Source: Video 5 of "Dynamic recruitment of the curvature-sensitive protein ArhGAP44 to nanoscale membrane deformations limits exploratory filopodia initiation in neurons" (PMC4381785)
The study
The authors culture primary rat hippocampal neurons, raise or lower the level of ArhGAP44 (a protein with a membrane-curvature-sensing N-BAR domain and a GAP domain acting on the small GTPases Rac and Cdc42), and film dendrites live to test what the protein does in filopodia formation.

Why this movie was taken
It is an example of dendrite shape over time in a neuron transfected with a fluorescence marker only; the caption lists no ArhGAP44 construct or siRNA, so it appears to be a control cell, although the text cites it together with manipulated cells. Transfection was at day 11 in vitro, imaging 24 h later on a spinning disc confocal microscope. Single panel, greyscale: white is the marker, probably filling the cytosol (the caption does not name it), so it shows the outline and thickness of the dendrite. One frame every 60 s, 9 frames, clock printed from 0 to 8 min. Scale bar 2 µm.

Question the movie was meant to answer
Does the outline of a short stretch of dendrite change over several minutes, and if so where, when and how?

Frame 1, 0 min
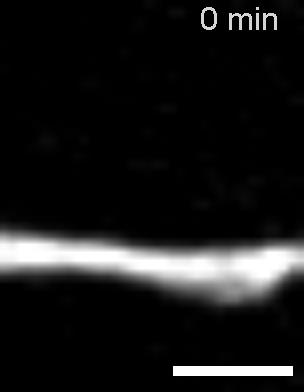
This stretch of dendrite, about 0.6 to 0.7 µm thick, belongs to a young hippocampal neuron about 12 days in culture, an age at which dendrites typically still send out many filopodia, thin actin-rich protrusions that sample nearby axons and can become spines. The shaft is held open by microtubules, with cortical actin beneath the membrane. In other work, Rac and Cdc42 drive branched and bundled actin assembly that pushes this membrane outward, while GAPs such as ArhGAP44 switch those GTPases off. Its N-BAR domain could direct that brake to curved membrane, so the study asks whether local membrane shape helps decide where a filopodium may start. This cell, apparently a control, should show the normal behaviour with its own ArhGAP44.

At the start, the dendrite carries no filopodium. One flank is smooth, but the other swells into a broad, low bulge about 2 µm long at its base, rising roughly half a micrometre and ending steeply on one side. The marker is weaker in the outer bulge than in the shaft, so this part probably holds a thinner layer of cytoplasm, like a small lamellar sheet. It could be an actin-driven protrusion, a stubby spine precursor or a fixed varicosity; a single time point cannot tell these apart.

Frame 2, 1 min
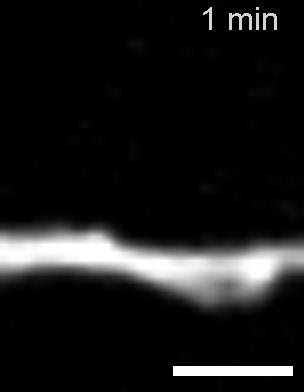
The dendrite is remodelling its membrane at two places within a minute. On the flank opposite the bulge, about 2 µm along the shaft, the smooth edge has pushed out into a small, steep-sided shoulder, only 0.15 to 0.25 µm high. The marker fills it almost as strongly as the shaft, so cytoplasm has moved in with the membrane. A local burst of actin assembly beneath the membrane would fit both the speed and the small size, but actin is not labelled here. The step is close to the resolution limit, so it must persist or grow before it counts as a filopodium starting.

The older bulge keeps its size, but its outer edge has flattened and broadened away from its steep side, and a dimmer patch now separates two brighter parts. This makes a fixed varicosity less likely and favours a thin, mobile sheet, although a slight focus shift could also redistribute the signal.

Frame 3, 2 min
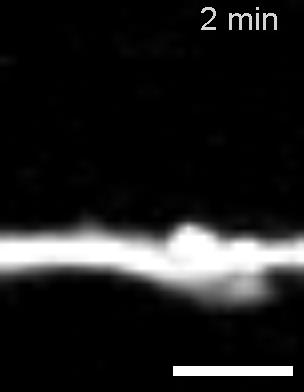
The dendrite has thickened beside the bulge and put out a new, thick protrusion within one minute. Along about 2 µm of shaft the flank opposite the bulge has moved out by about 0.2 µm, and this stretch carries nearly half as much marker again, while the shaft at the end of the field furthest from the bulge is unchanged. Cytoplasm has therefore gathered locally, or this stretch has come into better focus. On it stands a rounded knob about 0.8 µm wide, 0.4 to 0.5 µm above the old edge but only some 0.2 to 0.25 µm above its neighbours, with a lower bump about 1 µm away. The marker fills the knob, unlike the dim bulge. Branched actin pushing on a broad patch of membrane, probably under Rac control, would give a blunt shape like this. The blunt shape alone does not rule out a filopodium starting, because dendritic filopodia are themselves built largely of branched, mixed-polarity actin (PMC9998662).

The earlier shoulder, about 1.6 µm from the knob, has lost its steep side but persists as a faint, low point; the opposite edge of the shaft has kept its place, so the knob is not that shoulder slid along. The bulge persists, with its marker redistributed again, which supports a mobile sheet.

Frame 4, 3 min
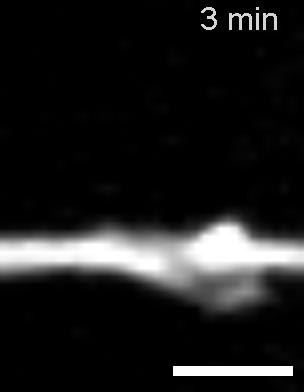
The dendrite has shifted its thick swelling along the shaft instead of extending it into a filopodium. The knob's peak now lies about 0.65 µm further along the same flank, scarcely taller than before, between the earlier knob and the smaller bump, which is no longer separate. The bulge's steep end has hardly moved, so drift of the whole field does not explain this. Either the swelling travelled or one part sank while its neighbour rose; one frame per minute cannot separate these. About 10 nm/s is far slower than typical motor-driven transport and would fit a shifting zone of actin assembly, though that is a guess. This weakens my earlier picture of a protrusion pushing out at one fixed site.

The low shoulder nearer the smooth end of the shaft is still there for a third minute, about 0.3 µm closer to the knob, so it is more than a passing flicker. Between the two, where the near side of the old knob stood, the shaft's marker has dimmed through its whole width, so cytoplasm there is probably thinner, displaced by an organelle, or slightly out of focus. The opposite bulge now has a brighter rim around a dim interior, as a thin sheet with a thickened, ruffle-like edge would, but a fine process looping beside the shaft could look similar.

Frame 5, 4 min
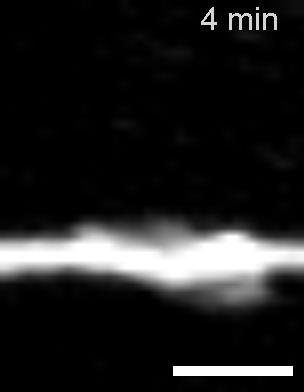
The dendrite is taking its thick knob back into the shaft while pushing out thinner membrane elsewhere on the same flank. The knob has lost roughly half its height, leaving a low mound, but its peak has stayed in place, so the steady travel along the shaft that I considered at 3 min now looks less likely. Local rise and collapse fits better, probably as actin assembly wanes and membrane tension pulls the surface in.

The dim stretch of shaft beside it has refilled with marker within a minute, so it was a passing displacement of cytoplasm, an organelle moving through or a focus change, not a lasting constriction.

Above that stretch, about 1 µm from the knob, a faint, broad bump now rises some 0.3 µm, dim enough to be a thin sheet or a protrusion partly out of focus. A smaller shoulder has sharpened about 1.3 µm beyond it. The opposite bulge persists, slightly lower. No filopodium has formed.

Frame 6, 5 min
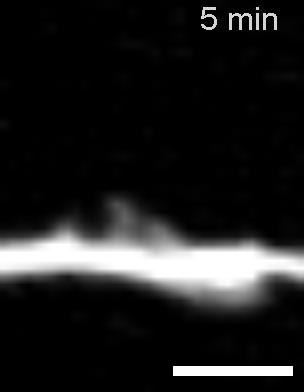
The dendrite has pushed its thin membrane further out, making this flank's tallest protrusion so far while the thick knob has almost gone. The faint bump of 4 min has become a dim sheet about 1.3 µm wide at its base, with two lobes. The nearer lobe lies close to the old bump, while the taller one, new and narrower, stands about 0.7 µm above the shaft and some 0.7 µm further from the knob. The marker is weak throughout, so the sheet holds little cytoplasm. Branched actin spreading the sheet, with growth concentrating at the tip of the narrow lobe, would fit: dendritic filopodia elsewhere are built largely of branched, mixed-polarity actin that elongates at the tip (PMC9998662). A process tilting into focus could look similar.

The small shoulder beyond it is now a pointed tip, about 0.4 µm further along, so it moved or was replaced. The opposite bulge has filled more evenly with marker and lost its bright rim, which weakens my looping-process alternative. The taller lobe is a candidate filopodium if it persists and narrows.

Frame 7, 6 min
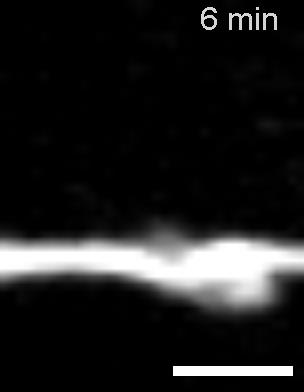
The dendrite has abandoned its candidate filopodium: the narrow, 0.7 µm lobe appeared and vanished within two frame intervals, and the pointed tip beyond it has flattened too. Unless the actin network inside keeps growing, membrane tension, actin disassembly and perhaps myosin-II pulling from the base could draw in such a thin sheet within a minute. Local GAP activity could help by ending Rac or Cdc42 signalling, but neither is measured here. A process tilting out of focus remains possible, but the shaft's edges are as sharp as before, so general defocus is unlikely.

Only the nearer lobe persists, as a low, faint mound. Beneath it the marker has dimmed in a notch on this side of the shaft, within 0.1 µm of where the shaft dimmed at 3 min, although this time the rest of its width stays filled. Cytoplasm there may be repeatedly thinned or displaced. The flank where the thick knob sank has rounded up slightly, barely beyond flicker.

The opposite bulge has gathered marker at its steep end, which now looks squarer and reaches about 0.2 µm further along the shaft, as expected if cytoplasm moves within a long-lived, mobile protrusion.

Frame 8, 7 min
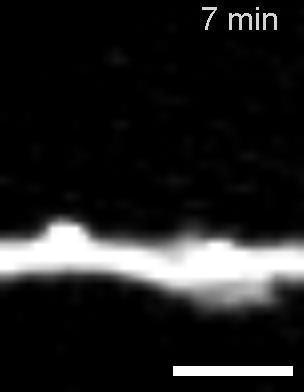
The dendrite has raised a second thick, marker-filled protrusion within one minute, about 1.7 µm from the old faint mound and within 0.1 µm of where the pointed tip flattened after 5 min. It stands about 0.3 µm above a flank that was nearly smooth at 6 min and is roughly 1 µm wide at its base. The opposite edge of the shaft has not moved there, so this is local outgrowth rather than bending of the dendrite. Its blunt shape resembles the 2 min knob, which would fit another burst of branched actin, perhaps at a site left primed by the earlier tip. A protrusion rotating into focus could look the same.

The faint mound has weakened and now lies about 0.4 to 0.5 µm closer to the old knob site, while the notch stays in place and has partly refilled. The opposite bulge keeps its outline but has lost about half of the marker gathered at its steep end. Beyond that end the shaft has thickened from about 0.55 to 0.75 µm, so cytoplasm may have moved on along the dendrite; changing depth in focus could contribute to both. Still no filopodium has formed.

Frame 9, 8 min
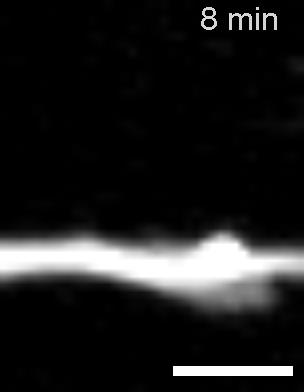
The dendrite has taken back its second thick protrusion within a minute, while a low bump near the first knob's 3 to 4 min site, directly across the shaft from the bulge, has sharpened into another knob. The 7 min protrusion has sunk to a low swell, its remnant peak about 0.4 µm closer to the first knob, so it lasted less than two frame intervals. The new knob is rounded, marker-filled, about 0.8 µm wide at its base and 0.2 to 0.25 µm high. Its peak rose only about 0.1 µm this minute, from the slight rounding seen there since 6 min, so the site may stay primed for repeated actin assembly, though an organelle pushing the membrane outward or a focus change could look similar.

The faint mound has nearly gone and its notch has largely refilled. The opposite bulge keeps its place and has lost the rest of the marker gathered at 6 min, and the shaft beyond it is back to about 0.55 µm, so both fillings were brief.

Over 8 min, this presumed control dendrite changed shape mostly at several spots on one flank, in bursts of about a minute or a few minutes, while the thickening of the shaft beside the bulge since 2 min remained. None of the bursts became a lasting filopodium, and the marker alone cannot show whether ArhGAP44 ended them.

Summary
Dendrites of young hippocampal neurons reshape as cortical actin pushes on the membrane while tension and actin disassembly pull it back. In other work, Rac and Cdc42 promote this assembly, and GAPs such as ArhGAP44 restrain them (PMC10129027). Dendritic filopodia are built largely of branched, mixed-polarity actin (PMC9998662). The marker reports only where cytoplasm goes, so the actin mechanism here is inferred.

This dendrite kept one broad, dim bulge on one flank for all 8 min, while marker inside it redistributed. The opposite flank was smooth at 0 min and raised a low shoulder at 1 min. By 2 min the shaft beside the bulge had gained nearly half as much marker again, its flank had moved out by about 0.2 µm, and a thick knob stood on it. That local thickening largely remained to the end. The knob lay about 0.65 µm further along at 3 min and had sunk by about half at 4 min. A faint sheet appeared at 4 min, reached about 0.7 µm in a narrow lobe at 5 min, and shrank to a low mound by 6 min. A second thick protrusion rose at 7 min and collapsed by 8 min, when a low bump near the 3–4 min site had sharpened into another knob. No lasting filopodium formed.

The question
Yes, the outline changes, mostly along one flank, at about three neighbouring zones: on average that flank moved about 0.09 µm per minute, against 0.03 µm on the bulge's flank. Comparing 1 with 2 min shows lasting thickening and a knob, 2 with 4 min shows the knob shifting and sinking while a thin sheet appears, 5 with 6 min shows that sheet's tall lobe being lost, and 6 to 8 min shows renewed outgrowth. Protrusions rose about 0.15 to 0.7 µm and often appeared or disappeared between frames, whereas the bulge persisted.

The movie answers where and roughly when clearly, but how only partly. One-minute sampling misses intermediate steps, processes could tilt through focus, and neither actin nor ArhGAP44 is visible. One presumed control cell cannot show ArhGAP44's effect. Another marker-only neuron of the study (Video 1) keeps a filopodium for 43 min on a calmer shaft, so a single control does not define normal. In the study's knockdown Video 6, a filopodium reaches about 1.9 µm at 3 min and is gone by 5 min, so withdrawal within minutes can happen even when ArhGAP44 is targeted for knockdown and is not by itself a sign of its action.

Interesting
1. The active flank seems to reuse sites, but some may never have been fully given up. A low shoulder stayed within about 0.3 µm of one spot from 1 to 4 min and a remnant lay there at 8 min; the 5 min tip and the 7 min protrusion lay within 0.1 µm of each other; the 8 min knob rose within about 0.2 µm of the 3–4 min one, from rounding present since 6 min. Local actin regulators or residual membrane curvature could prime these sites. Confidence is low to moderate; long, fast movies with actin and curvature-sensor labels, compared with randomised positions, would test this.

2. The bulge outlasted its neighbours while its marker fluctuated, and the shaft across from it thickened and stayed so from 2 min. The bulge may be a mobile sheet or early spine precursor with a stable base. I am fairly sure it persisted, but unsure of its identity; volumetric super-resolution imaging with actin, microtubule and postsynaptic labels would help.

3. The shaft's marker dimmed at nearly the same place at 3 min, through its whole width, and at 6 min, on the active side only, then refilled. A passing organelle could exclude marker and push the membrane, or cytoplasm could thin locally. Confidence is low because focus could contribute and the bright shaft is clipped at the top of the display range; mitochondrial or endosomal labels with a membrane marker and fast z-stacks would separate these.

